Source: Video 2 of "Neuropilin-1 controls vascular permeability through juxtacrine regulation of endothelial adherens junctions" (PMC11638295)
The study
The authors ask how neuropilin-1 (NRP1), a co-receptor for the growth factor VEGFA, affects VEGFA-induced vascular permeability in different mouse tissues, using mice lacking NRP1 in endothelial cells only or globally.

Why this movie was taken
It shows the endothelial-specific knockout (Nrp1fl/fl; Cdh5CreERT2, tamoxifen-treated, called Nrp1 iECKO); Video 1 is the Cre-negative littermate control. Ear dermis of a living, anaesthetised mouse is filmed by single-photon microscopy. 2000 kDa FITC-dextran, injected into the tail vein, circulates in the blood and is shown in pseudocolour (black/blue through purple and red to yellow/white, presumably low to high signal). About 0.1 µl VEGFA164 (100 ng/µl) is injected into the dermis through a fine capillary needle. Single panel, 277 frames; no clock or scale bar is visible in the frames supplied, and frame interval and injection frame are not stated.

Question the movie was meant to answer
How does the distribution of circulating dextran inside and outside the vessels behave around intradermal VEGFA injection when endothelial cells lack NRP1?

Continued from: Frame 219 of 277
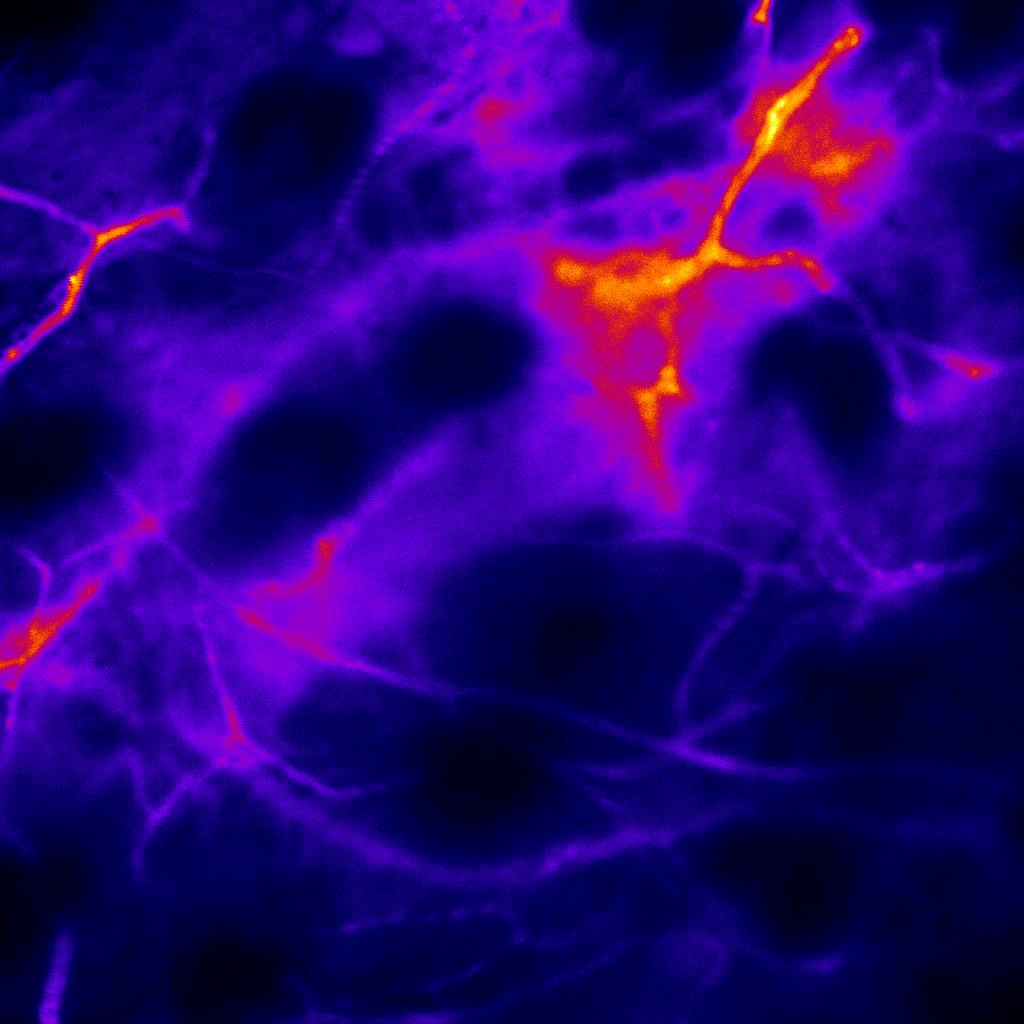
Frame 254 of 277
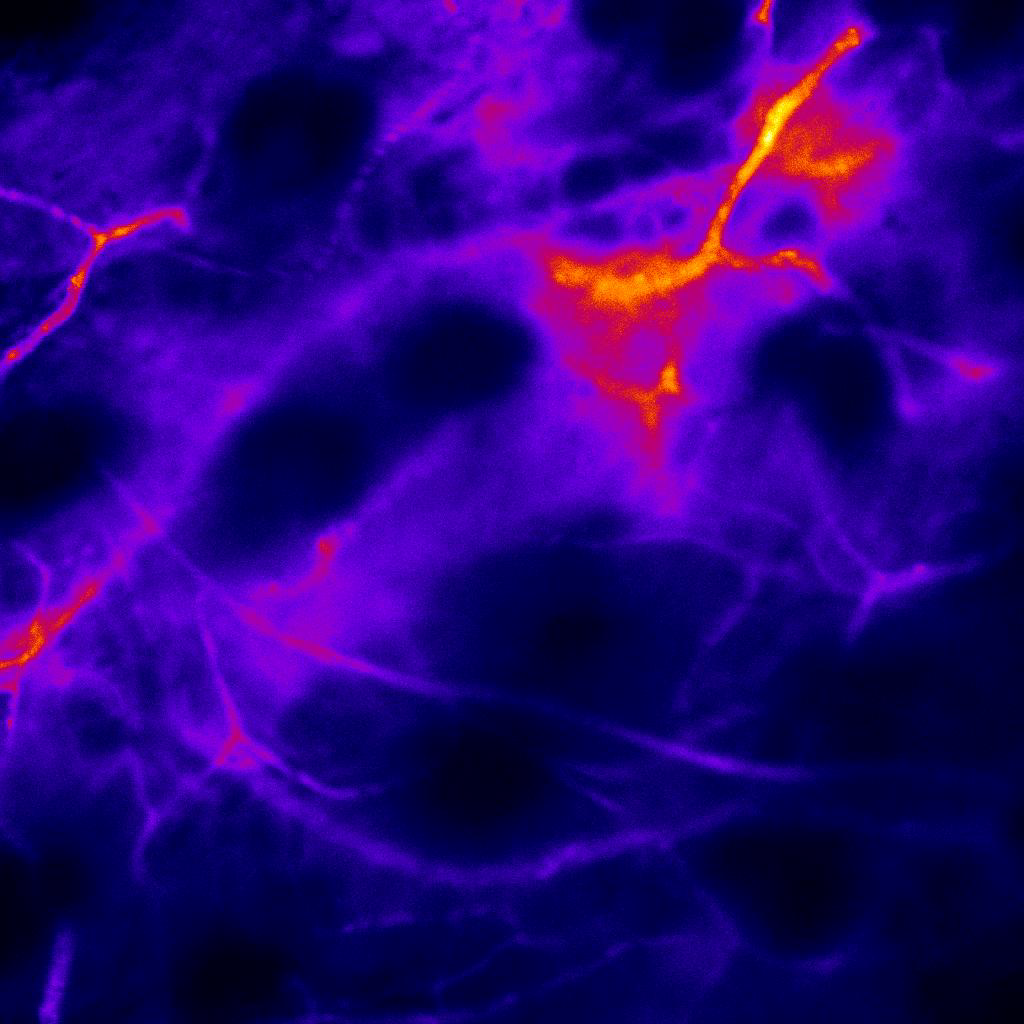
The escaped dextran is mostly holding its plateau, but the lower wedge and the central pool each lose about a tenth of their signal. The core on the small branch shrinks to a smaller bright spot, and the streak below it fades. The upper wedge falls only slightly, the tissue around the loop is steady, and the far upper-left dermis still gains about a fifth, so a uniform gain change is not the cause. The thin line joining the core to the upper wedge also breaks up, as a narrow branch emerges on the core's other side. This suggests that part of the bright signal was lumen, now holding less plasma or drifting out of focus. Slow movement of the viewing plane toward the wider vessels would dim the core and the central pool together. Slower entry with continued spread into the matrix could also contribute, but the decline alone does not demonstrate resealing.

Blood still seems to move nearby: the capillary curving around the large dark disc below the wedge fades and breaks up, while another beside the loop's end brightens and then dims. Neither gains a cloud.

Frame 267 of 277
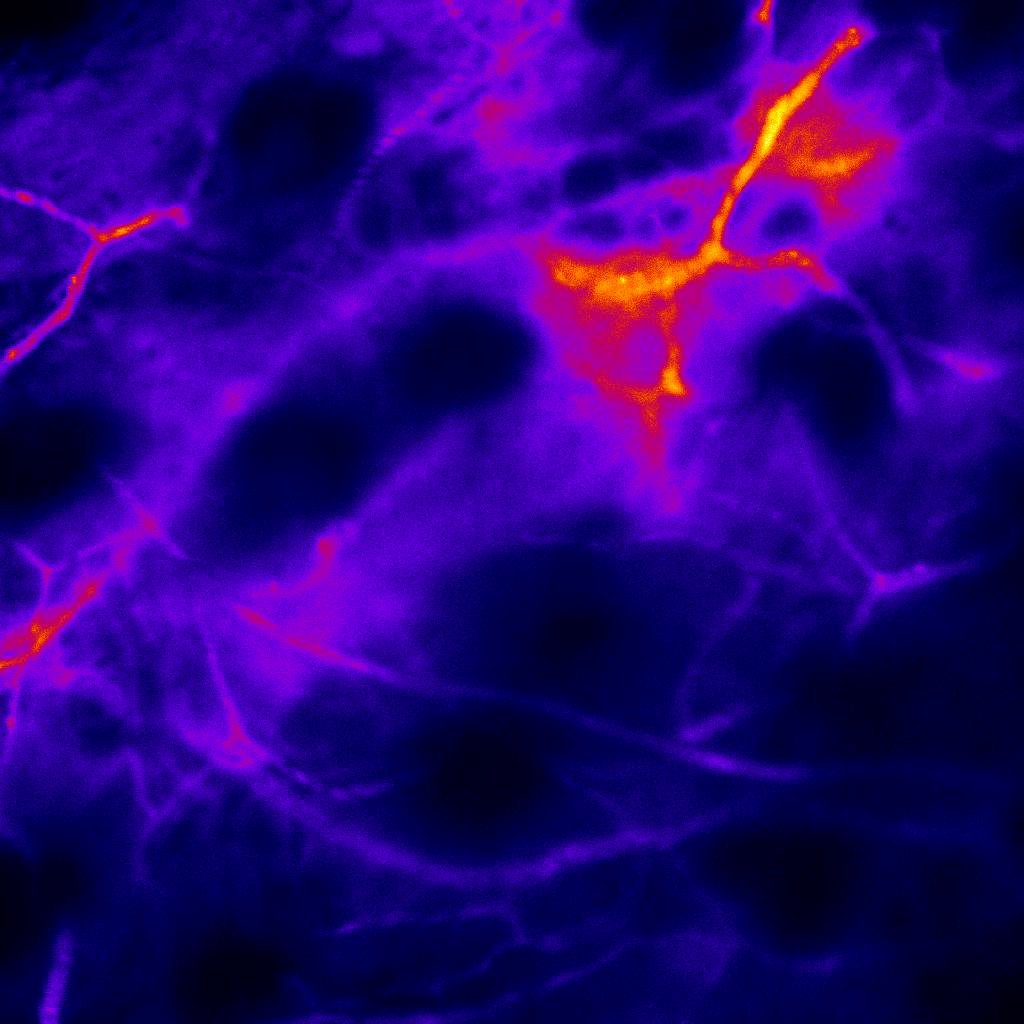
The leak itself did not visibly change: the wedge, the tissue around the loop and the central haze keep their dextran signal and borders, so slow continued entry and trapped tracer behind resealed junctions both remain possible.

Blood within the lumens accounts for most of what does change. The thin line joining the core on the small branch to the upper wedge brightens briefly while the core shrinks, then both are bright at the end. A narrow vessel refilling with plasma between blood cells would do this, which supports the core being partly lumen. It also supports lumen filling or focus, more than reduced leakage, as the reason for the core's earlier dimming.

Nearby, a short side branch of a lower vessel fills, dims and refills, and a capillary along the rounded dark structure to the wedge's right becomes traceable. Neither gains a cloud. Perfusion probably continues, so any sites that remain open without endothelial NRP1 could still receive tracer.

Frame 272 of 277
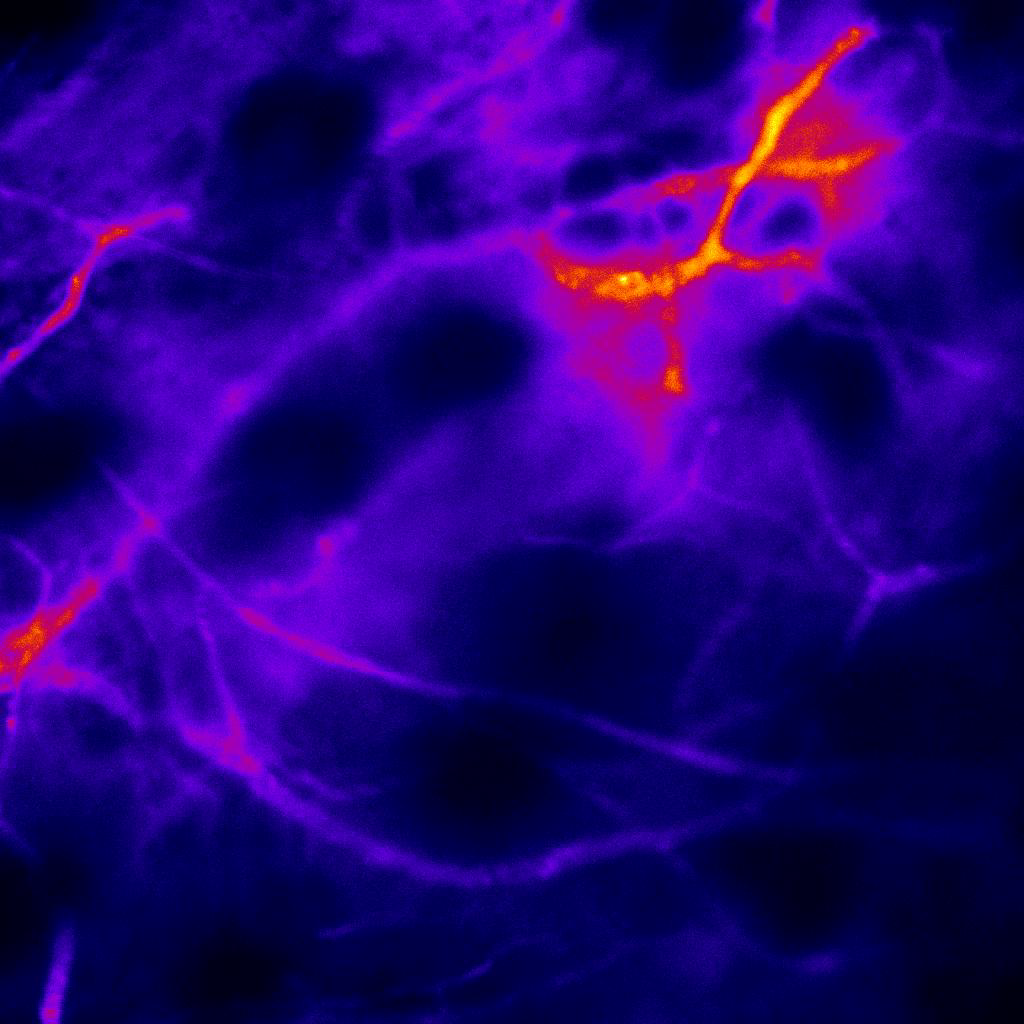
The escaped dextran probably did not change over these few frames. The dermis passed through another depth and nearly returned, by refocusing or tissue movement, revealing more of the leak than the usual plane shows. At that depth, likely shallower as before, the wedge is a dense, streaky pool and the elongated central haze becomes a second strong pool between the rounded dark structures. The excursion near frame 109 showed a similar plane, which allows a depth-matched comparison. The central pool is now roughly a quarter to two fifths brighter and the dermis to its left about twice as bright, while the wedge has changed much less. Dextran therefore kept accumulating outside the wedge between the two views.

The core on the small branch resolves into a fork of narrow vessels, with the streak below it as their continuation, so both are largely lumen within leaked tracer. The right-margin patch is again a curved vessel. Beaded capillaries beside these pools suggest blood is still passing.

The current plane lies slightly beyond the starting depth, showing wide vessels crossing the loop. Substantial leakage thus occurred without endothelial NRP1, through VEGFA or injury, but whether openings remain is unresolved.

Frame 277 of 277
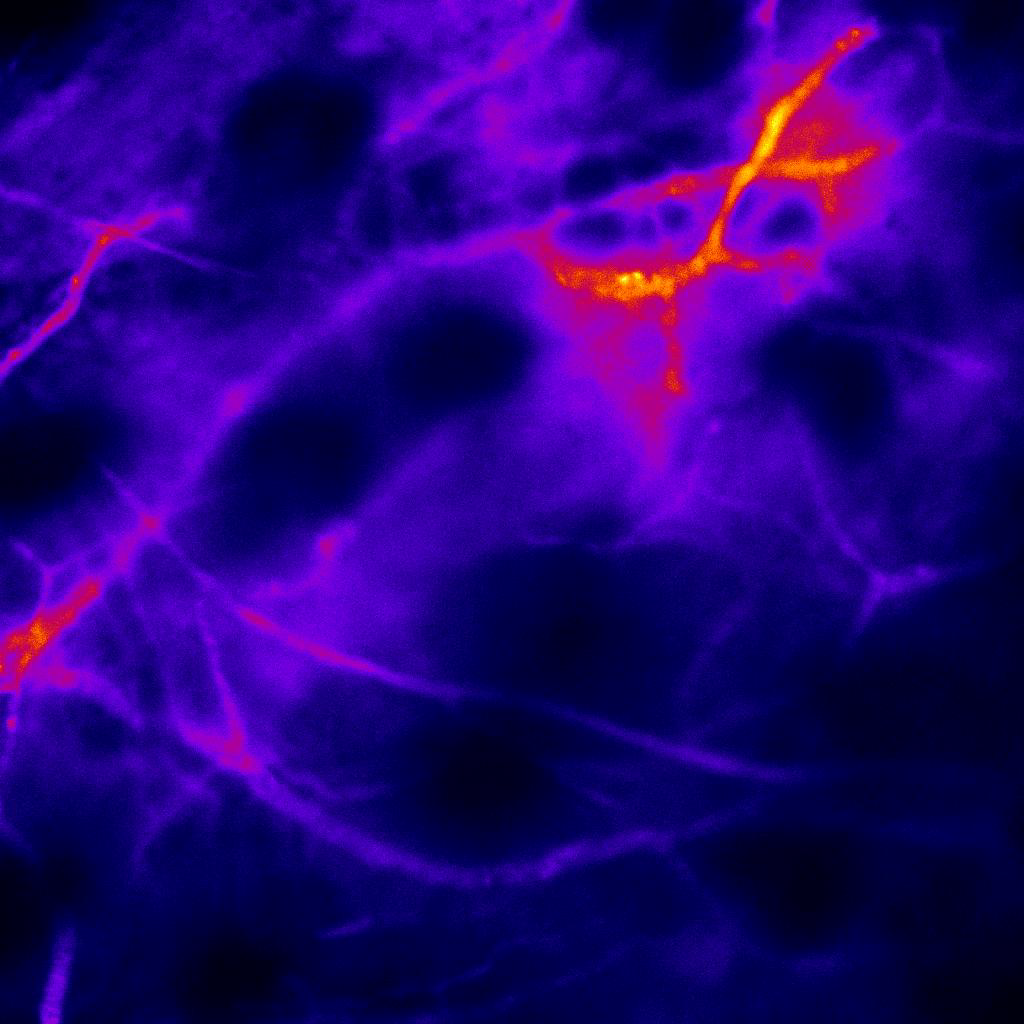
The leak itself did not visibly change in these last frames: the wedge, the tissue around the loop and the central pool keep their dextran signal and borders. What changes is inside small vessels where blood still passes. Two fine capillaries beside the dark structure to the wedge's right fade and refill at different moments, and the capillary at the wedge's tip loses and regains short stretches. Blood cells alternating with plasma would do this, and neither vessel gains a cloud.

The movie therefore ends with dextran in bright pools around the loop, wedge and central dermis and as fainter haze through much of the upper and left dermis, while blood still appears to flow. Slow continued entry and trapped tracer behind resealed junctions remain indistinguishable. Endothelium expected to lack NRP1 still leaked, probably because VEGFA signalled through VEGFR2, perhaps helped by NRP1 on perivascular cells, though needle injury or incomplete deletion could contribute. Whether losing NRP1 raised or lowered leakage needs comparison with the littermate control.

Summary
The dermal endothelium keeps 2000 kDa dextran in the blood until sizeable gaps open in the vessel wall. In frame 1, dextran fills the vessels and the tissue between them is dark. At frames 8–9 the dermis is abruptly displaced, probably by the needle or injected fluid, and vessels are visible again by frame 12. Haze then grows at focal sites on a small branch below the capillary loop and in the central dermis (frames 12–25). By frame 45 the first has merged with haze under the loop into a wedge, and the loop's surroundings fill through frame 104. Detector gain or illumination rose about 2.2-fold during frame 26 and halved during frame 45, each partway through a scan, so brightness cannot be compared across them; it may also have dropped near frames 9–10.

The wedge nears a plateau by about frame 104, but haze keeps spreading. At constant settings, the area above one fixed signal level grows from 13% of the field at frame 46 to 33% at 104, 49% at 184 and 55% at 254. Gain over the whole field slows steadily and almost stops after about frame 215. Views at a similar depth near frames 109 and 269 show the central pool brighter and the left dermis about twice as bright in the later one. Beaded capillaries suggest blood kept flowing. Pools persist at frame 277, so slow entry and retention behind resealed junctions remain indistinguishable.

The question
The movie answers this partly. Before injection, dextran is almost entirely intravascular (frame 1). Afterwards it escapes at discrete sites (frames 12–45), fills the tissue around the loop (69–104), spreads through much of the upper and left dermis and remains outside the vessels (104–277). Endothelium expected to lack NRP1 therefore still leaks, consistent with VEGFA signalling through VEGFR2, perhaps helped by perivascular NRP1. Needle injury, pressure or incomplete deletion could contribute, although in other work with a similar fine-capillary method VEGFA, but not PBS, caused dextran leakage in mouse ear dermis (PMC6048163). The littermate control movie, as identified by file order, also forms dextran pools bounded by rounded dark structures after a dark, displaced phase. One movie of each genotype, with differing fields and unknown frame intervals, cannot show whether NRP1 loss raises or lowers permeability. Exact delivery time, focus shifts and gain changes prevent a reliable leak rate.

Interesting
1. The two main leaks develop where frame 1 already shows a hazy capillary swelling (centre) and a bright bulb at a branch point (wedge core). Some segments may be predisposed to leak through weak junctions or sparse pericytes. Confidence is low, since these may be out-of-focus bends or forks. Baseline z-stacks, vehicle injections and later VE-cadherin and pericyte staining of the same site would test this.

2. Escaped dextran flows around rounded structures that stay far darker than the surrounding tissue through frame 277. Follicles or glands may partition the dermis and steer leaked plasma. Exclusion is fairly certain, but their identity is not. Follicle and basement-membrane labelling, with smaller dextrans, would show whether exclusion depends on size.

3. The tissue gains dextran ever more slowly: the rise over 20 frames falls more than tenfold between about frames 46 and 235. VEGFA-induced leakage is transient in other work (PMC6048163), so the openings may be resealing, but pools near plasma level, or tracer leaving the imaged layer, would give the same curve. A second-colour dextran injected late would enter the tissue only if openings remain.

